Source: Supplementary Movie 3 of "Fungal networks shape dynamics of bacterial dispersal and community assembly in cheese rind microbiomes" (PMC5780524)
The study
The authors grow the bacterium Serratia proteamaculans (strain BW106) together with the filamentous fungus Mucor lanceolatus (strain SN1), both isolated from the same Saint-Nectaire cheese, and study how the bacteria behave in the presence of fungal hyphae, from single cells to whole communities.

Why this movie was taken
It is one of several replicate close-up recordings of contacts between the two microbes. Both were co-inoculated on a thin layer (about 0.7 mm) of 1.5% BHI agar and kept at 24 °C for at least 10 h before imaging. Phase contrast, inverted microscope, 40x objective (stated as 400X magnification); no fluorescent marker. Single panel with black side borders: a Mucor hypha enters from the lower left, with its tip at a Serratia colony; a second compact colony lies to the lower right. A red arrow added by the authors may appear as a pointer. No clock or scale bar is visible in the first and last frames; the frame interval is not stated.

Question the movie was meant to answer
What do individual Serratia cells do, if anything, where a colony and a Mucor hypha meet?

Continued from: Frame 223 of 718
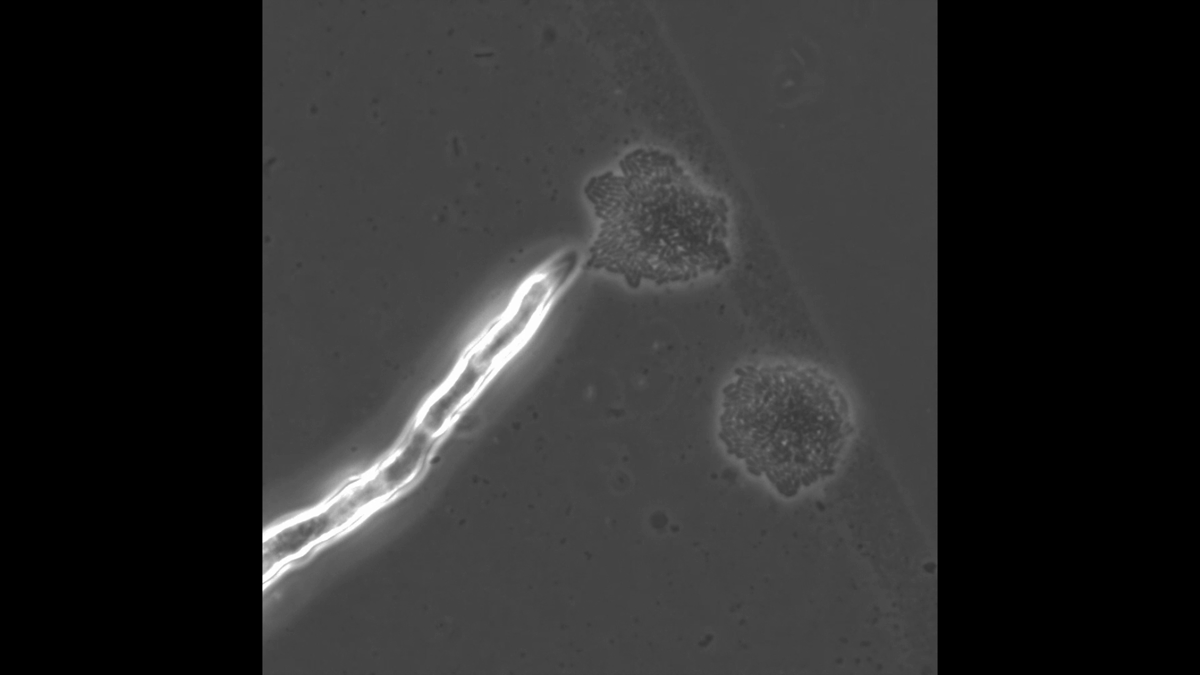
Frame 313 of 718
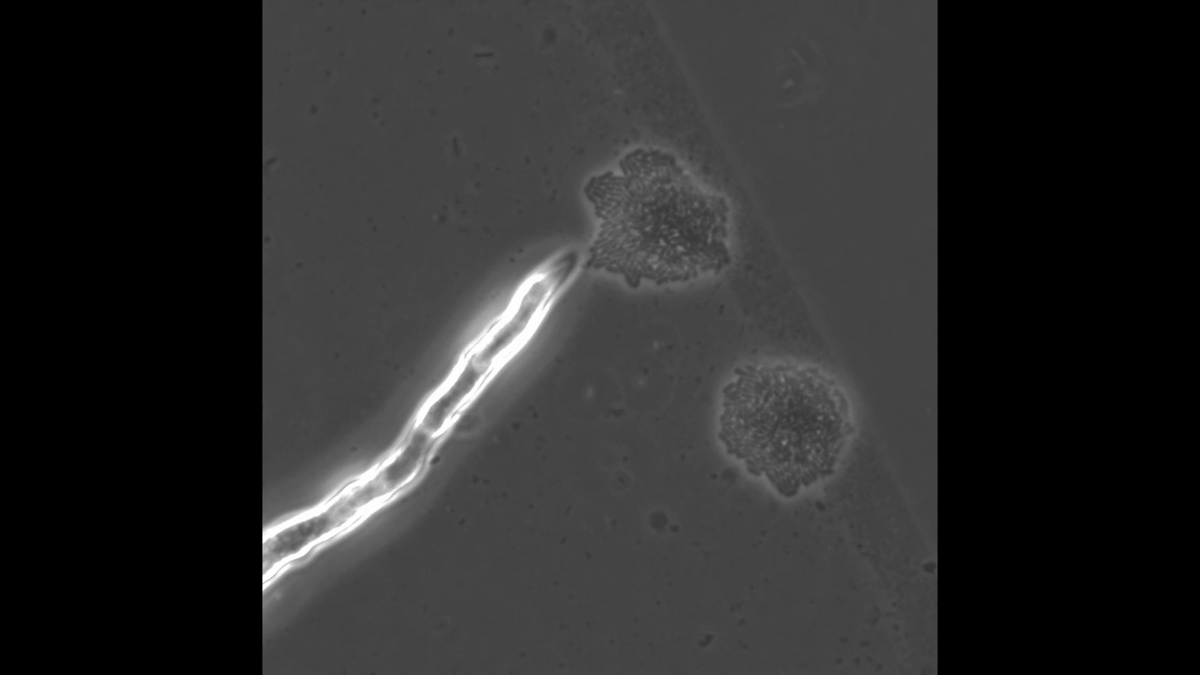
The Serratia cell has turned round and is swimming back toward the colony along the same Mucor wall. From its farthest point it repasses the bend and is about 14 cell lengths behind the apex by the end, where it has paused. Its return is as fast as its outward trip, which steady liquid flow cannot produce. Pulsing films that carry bacteria and sometimes reverse have been seen on hyphae-like filaments (PMC13637486), so one reversal is not proof of swimming. The cell uses the same flank both ways, so it probably follows one liquid channel between wall and agar.

The bacteria also offer a rough clock. Rods dividing on rich medium at 24 °C would be expected to enlarge a colony noticeably within an hour or so, yet neither colony has expanded or reshuffled its edge. The fungal contents keep their coarse pattern, with no obvious flow toward the tip. Together with the cell's quick trip, these favour a short recording, probably seconds to minutes. On that scale, the still colony edge shows only that rods are not being released immediately.

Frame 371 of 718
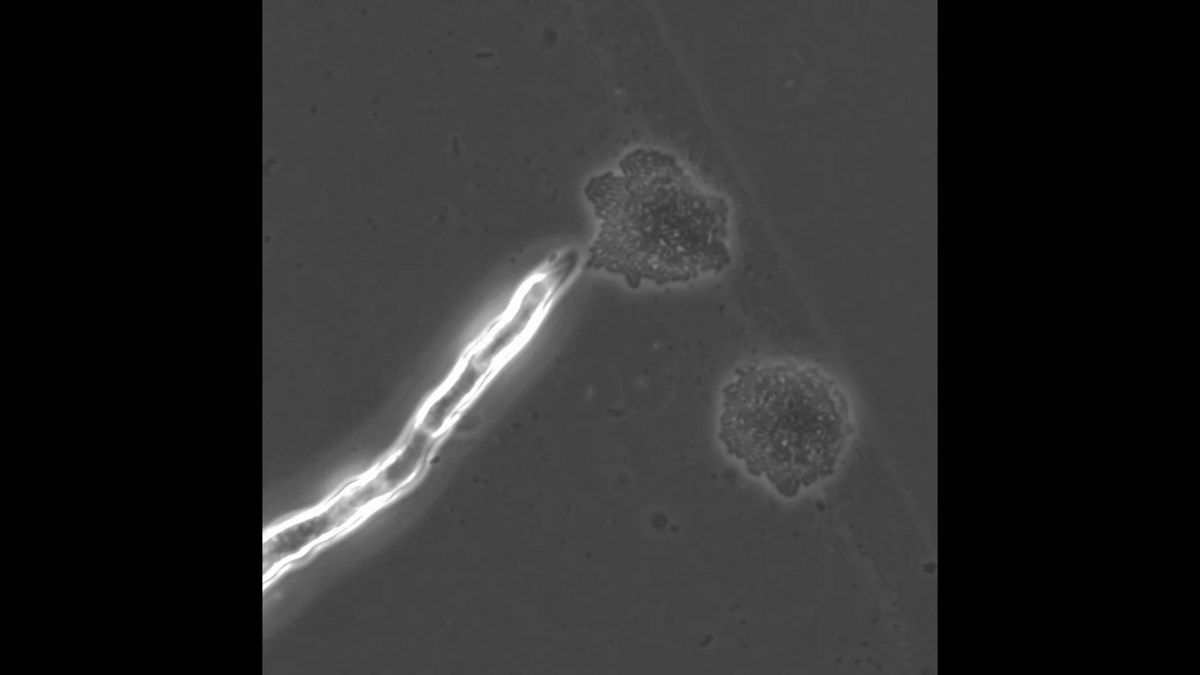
The Serratia cell completes its return trip and is back beside the Mucor tip. After its pause it moves on along the same flank, still a dent in the bright halo, then emerges as a distinct dark rod between one and two cell lengths behind the apex. It comes from farther back along the hypha, not from the colony, and is the same cell that left the tip earlier: it can be followed all the way out and back, and no second traveller appears.

The stop and restart, with a similar speed before and after, fits flagellar swimming with brief arrests better than liquid flow, though a pulsing film could also stop and start. The wet wall is evidently passable in both directions.

The corner rods keep their places and no gap has opened in the colony edge, so the colony has supplied no new cell. The separate colony, the stuck body at the bend and the tip position are unchanged.

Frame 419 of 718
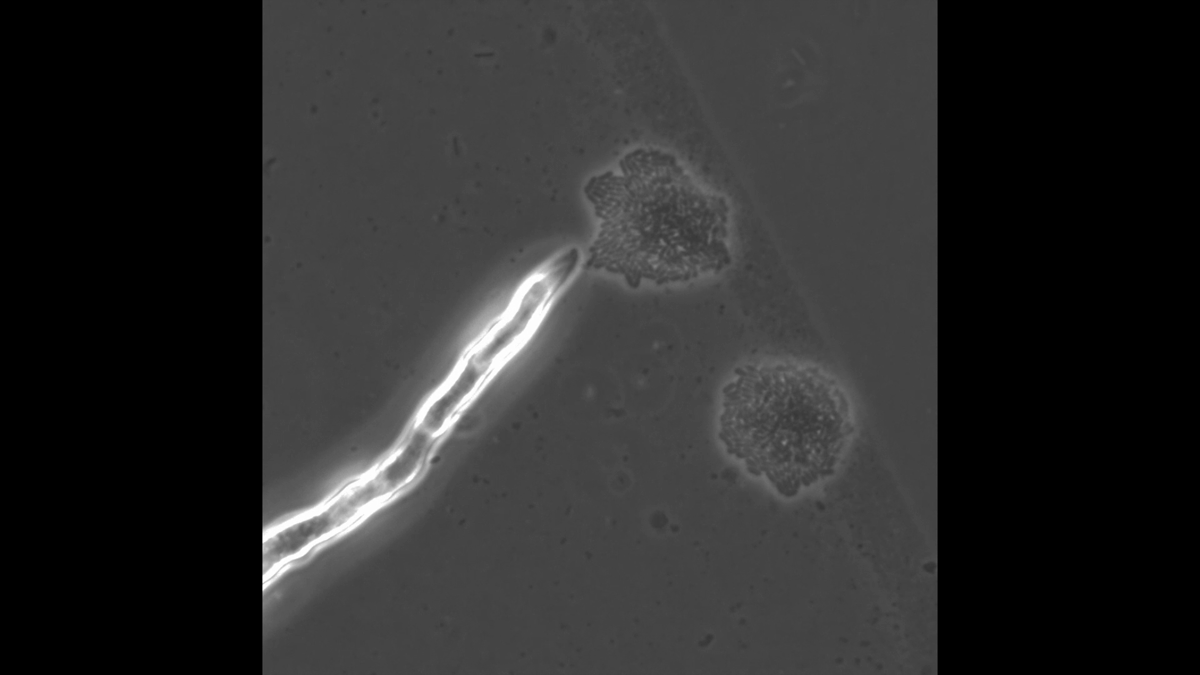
The Serratia cell moves from the flank onto the Mucor apex and stays there. It rounds onto the end of the fungus early in the interval, then swings from side to side across the colony-facing end, repeatedly changing its orientation. The apex looks broad and dark when the rod lies across it. It looks narrow, almost clean, when the rod lines up with the dark fungal tip, as at the end, but the cell has not left.

The rod keeps turning while the liquid junction stays the same shape, as a swimming cell would if it were pushing against a meniscus at the end of its track and finding no easy way onward. Attraction to tip exudates would hold it there too. Entry into the colony is not seen: the corner rods, about one cell length away, keep their arrangement, and none leaves. The body at the bend stays stuck, and the separate colony is unchanged.

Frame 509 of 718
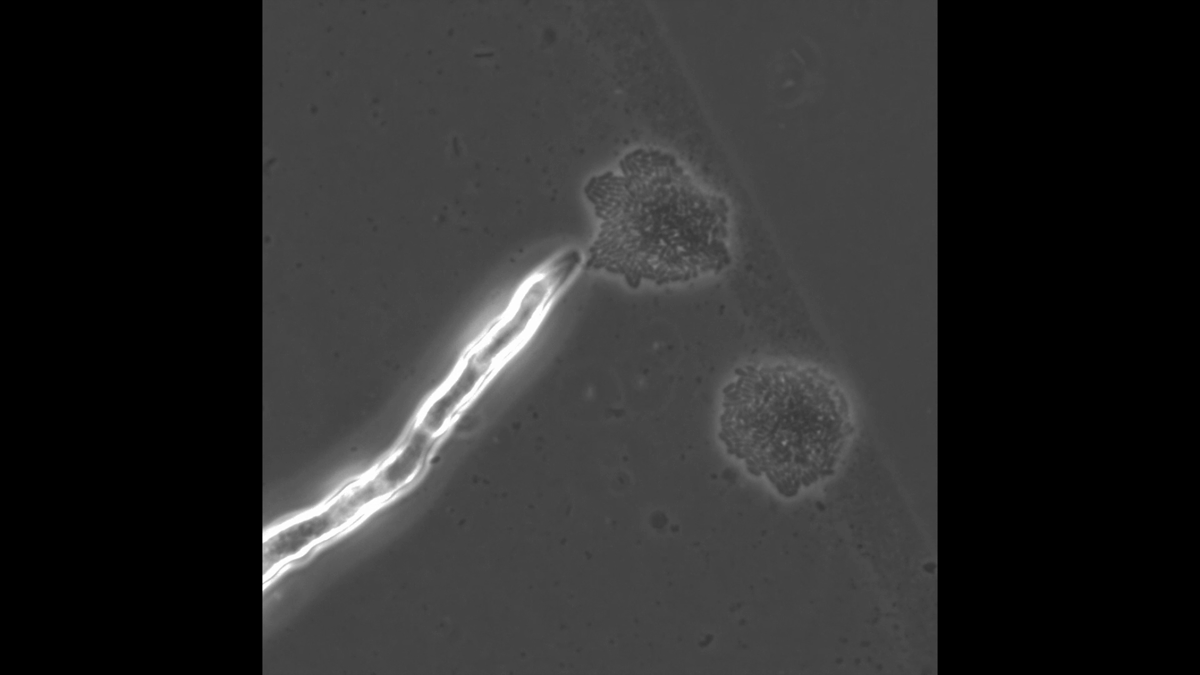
The Serratia cell remains at the Mucor apex throughout, pressed against the wall by its liquid film. It keeps sweeping back and forth over the colony-facing end, turning as it goes, so the apex alternates between narrow and broad. At the end it lies along the side toward the colony, which gives the blunt, dark look. Tip growth does not explain this shape, because the fungal end has not moved forward and repeatedly returns to its narrow form.

The stay is long compared with its pauses along the hypha, so the apex holds the cell better than the flank does. A swimmer that reaches the end of its liquid and meets a strongly curved wall would be trapped this way, and attraction to the fungus would look the same. Free tumbling of an inert particle is less likely, since this rod crossed the hypha in both directions.

Even with the occupied film so close, the nearest rods at the colony corner keep their arrangement, and none visibly crosses. The body at the bend and the separate colony are unchanged.

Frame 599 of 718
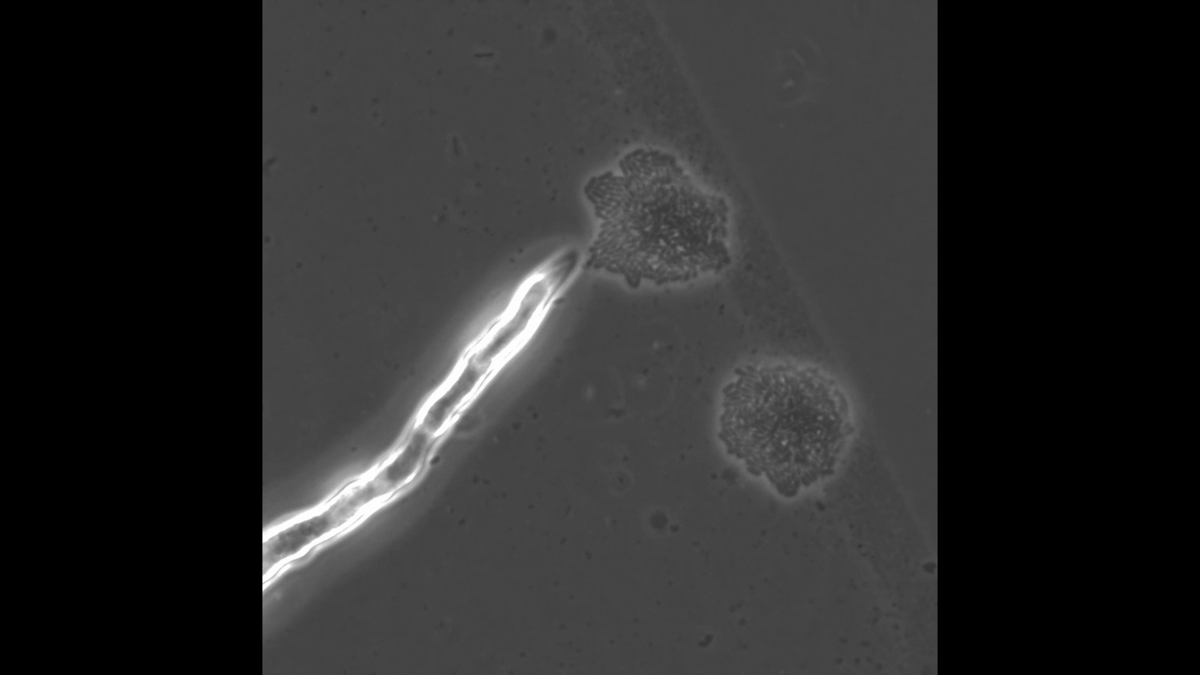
The Serratia cell ends its long stay at the Mucor apex and explores the flank facing the second colony. It first dips briefly onto the other side of the tip and returns, then slips off the apex as a distinct rod. It travels back along the wall for about seven cell lengths, entering the bright halo. There it turns round and comes forward again, hesitates, and is about four cell lengths behind the apex at the end. The apex is narrow once the rod is gone, which argues against tip growth.

This is a second out-and-back excursion, on the opposite flank and much shorter than the first. Liquid flow would have to reverse on each side of the hypha in turn, so swimming with reversals is the simpler reading, although flagella can't be seen. Both flanks evidently carry a usable film.

The cell stays beside the fungal wall rather than crossing open agar. The colony's corner rods keep their places, and the stuck body at the bend has not moved.

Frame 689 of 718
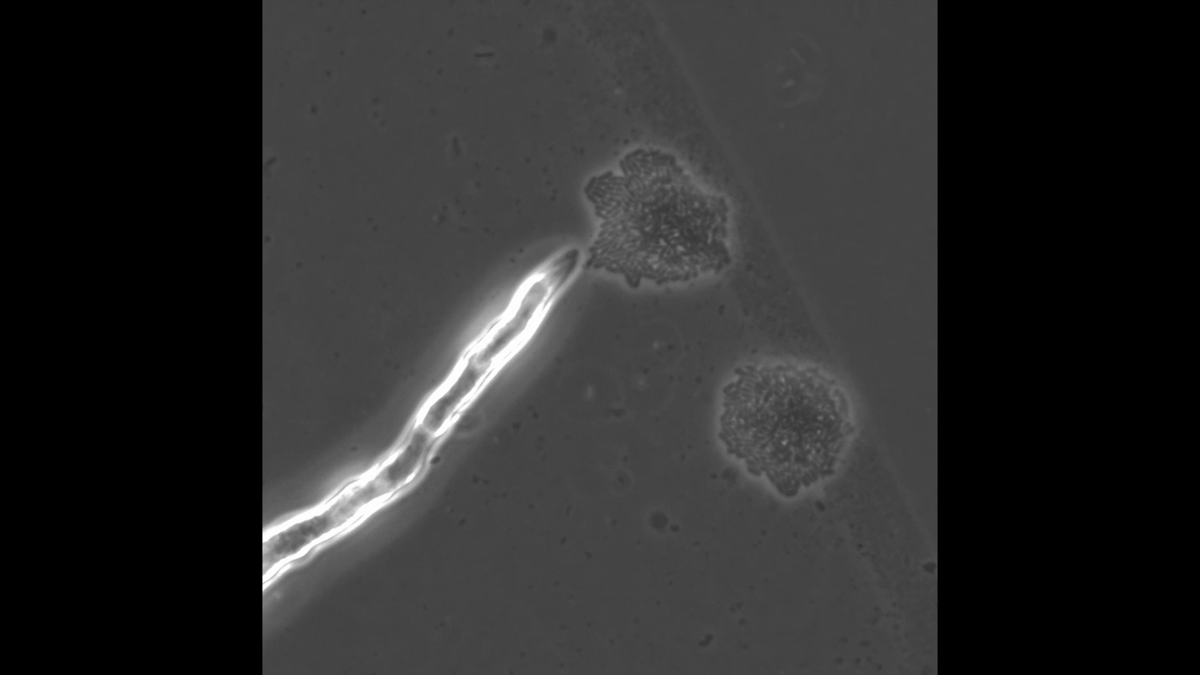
The Serratia cell circles the Mucor tip within its liquid film, and this is the clearest view yet of the route. It comes forward along the flank facing the second colony and reaches the apex. There it swings from side to side for a while, then rounds to the opposite flank, where it lingers about one cell length back. Near the end it moves onto the apex again and fades, as if passing over or under the fungal tip or out of focus.

Moving around the apex one way and then partly back is difficult for steady liquid flow to produce and fits a swimming cell. Surface tension probably holds it to the wall, making the tip a bend in its path rather than an exit. One rod can be followed throughout, so no exchange of cells is needed.

It passes very close to the colony's corner rods without visibly joining them, and none of them leaves. The separate colony and the stuck body at the bend are unchanged.

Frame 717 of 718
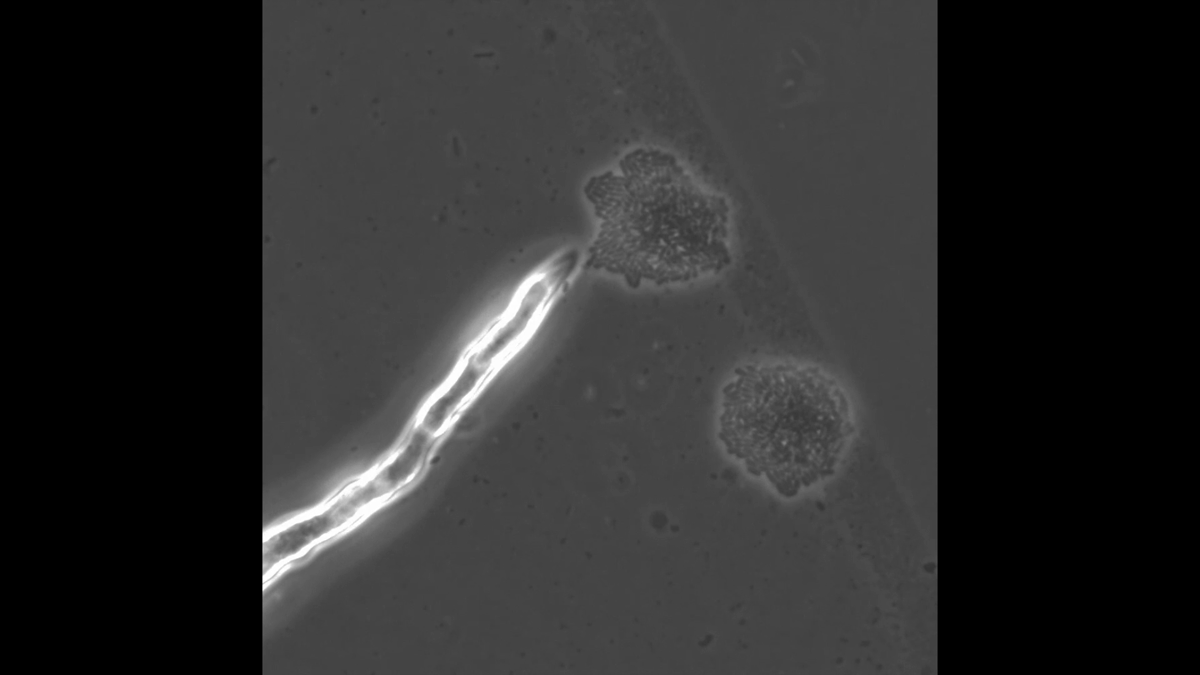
The Serratia cell turns back from the Mucor apex once more, which supports a swimmer patrolling a liquid track. At first it is only a faint smudge at the tip, probably above or below the fungal wall. Then it emerges as an oval rod on the side facing the second colony, slides two to three cell lengths back along that flank and slows. It lies lengthwise against the wall, then swings briefly across it. Moving, slowing and turning while the liquid junction stays unchanged fits flagellar swimming better than flow, though flagella can't be seen.

The corner rods still keep their places, and both colonies and the stuck body at the bend are unchanged. Over the recording, the hyphal film lets one bacterium run far along the fungus and back while its packed neighbours stay put. The movie does not show where that cell came from, or whether longer contact would free others.

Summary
Serratia rods dividing on agar stay packed unless enough liquid lets them swim; Mucor hyphae probably hold such liquid along their walls. Times are frame numbers because the frame interval is unknown. The hyphal tip lay beside one colony throughout, separated by a thin pale band. One rod-sized body, probably a Serratia cell, can be followed through the whole recording. It moved forward along the tip wall to the apex (frames 1–17), shuttled around it, and left along the opposite flank (by 83). Partly hidden in the bright halo, it ran past the bend to about 29 cell lengths behind the apex (217–223), turned, and returned along the same flank (by 371) with a pause near 301–317. It then stayed at the apex, swinging from side to side (377–529). A second trip, on the flank facing the second colony, took it about seven cell lengths back and forward again (531–623). It rounded the apex, lingered on the other side (655–683), and set off once more (699–717). Outward and return speeds on the long trip were alike, about one cell length every five frames. Colony outlines stayed unchanged, and the tip did not measurably lengthen, so the recording probably covers seconds to minutes.

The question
The movie shows what a freed cell does better than how it becomes free. One bacterium-sized body travels along the hyphal wall, pauses, rounds the apex and reverses, always within the presumed film; frames 1–83, 83–371 and 531–717 show this best. This supports hyphae serving as two-way tracks for individual swimming cells. Meanwhile, packed rods about one cell length from the apex do not visibly move, and none is seen leaving or joining the colony. The authors' legend says this pioneer cell had separated from the colony earlier; that happened before the recording. In their companion Movie 2, a rod at a colony edge does pull away onto a hypha. Identity as Serratia and flagellar propulsion are inferred. In Bacillus on Aspergillus hyphae, travel depends on flagella (PMC7574024), and non-motile cells did not disperse by themselves in thin films without flow (PMC9476585). Pulsing films can reverse bacterial flow on hyphae-like filaments (PMC13637486), which remains a less likely alternative here.

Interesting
1. The cell stays at the apex for about 150 frames, far longer than it pauses on the flanks, without visibly entering the colony. The meniscus may trap it, or tip exudates may attract it. The stay is certain, the cause is not. Tracking labelled wild-type, non-flagellated and non-chemotactic cells on live hyphae and wetted glass fibres would separate these.

2. A dark body at the hyphal bend stays fixed while the traveller passes twice on the opposite flank. It could be an attached bacterium, perhaps starting a biofilm, or debris. I'm confident it is stationary, but not what it is. Fluorescent Serratia and longer imaging would show whether it is a cell and whether it divides.

3. The contacted colony is more irregular than its neighbour, with an indented edge facing the tip from the first frame. Cells may have left there earlier, or growth may simply have been uneven. This is a weak guess from two colonies. Imaging many colonies before and after hyphal arrival, with labelled cells, would test it.

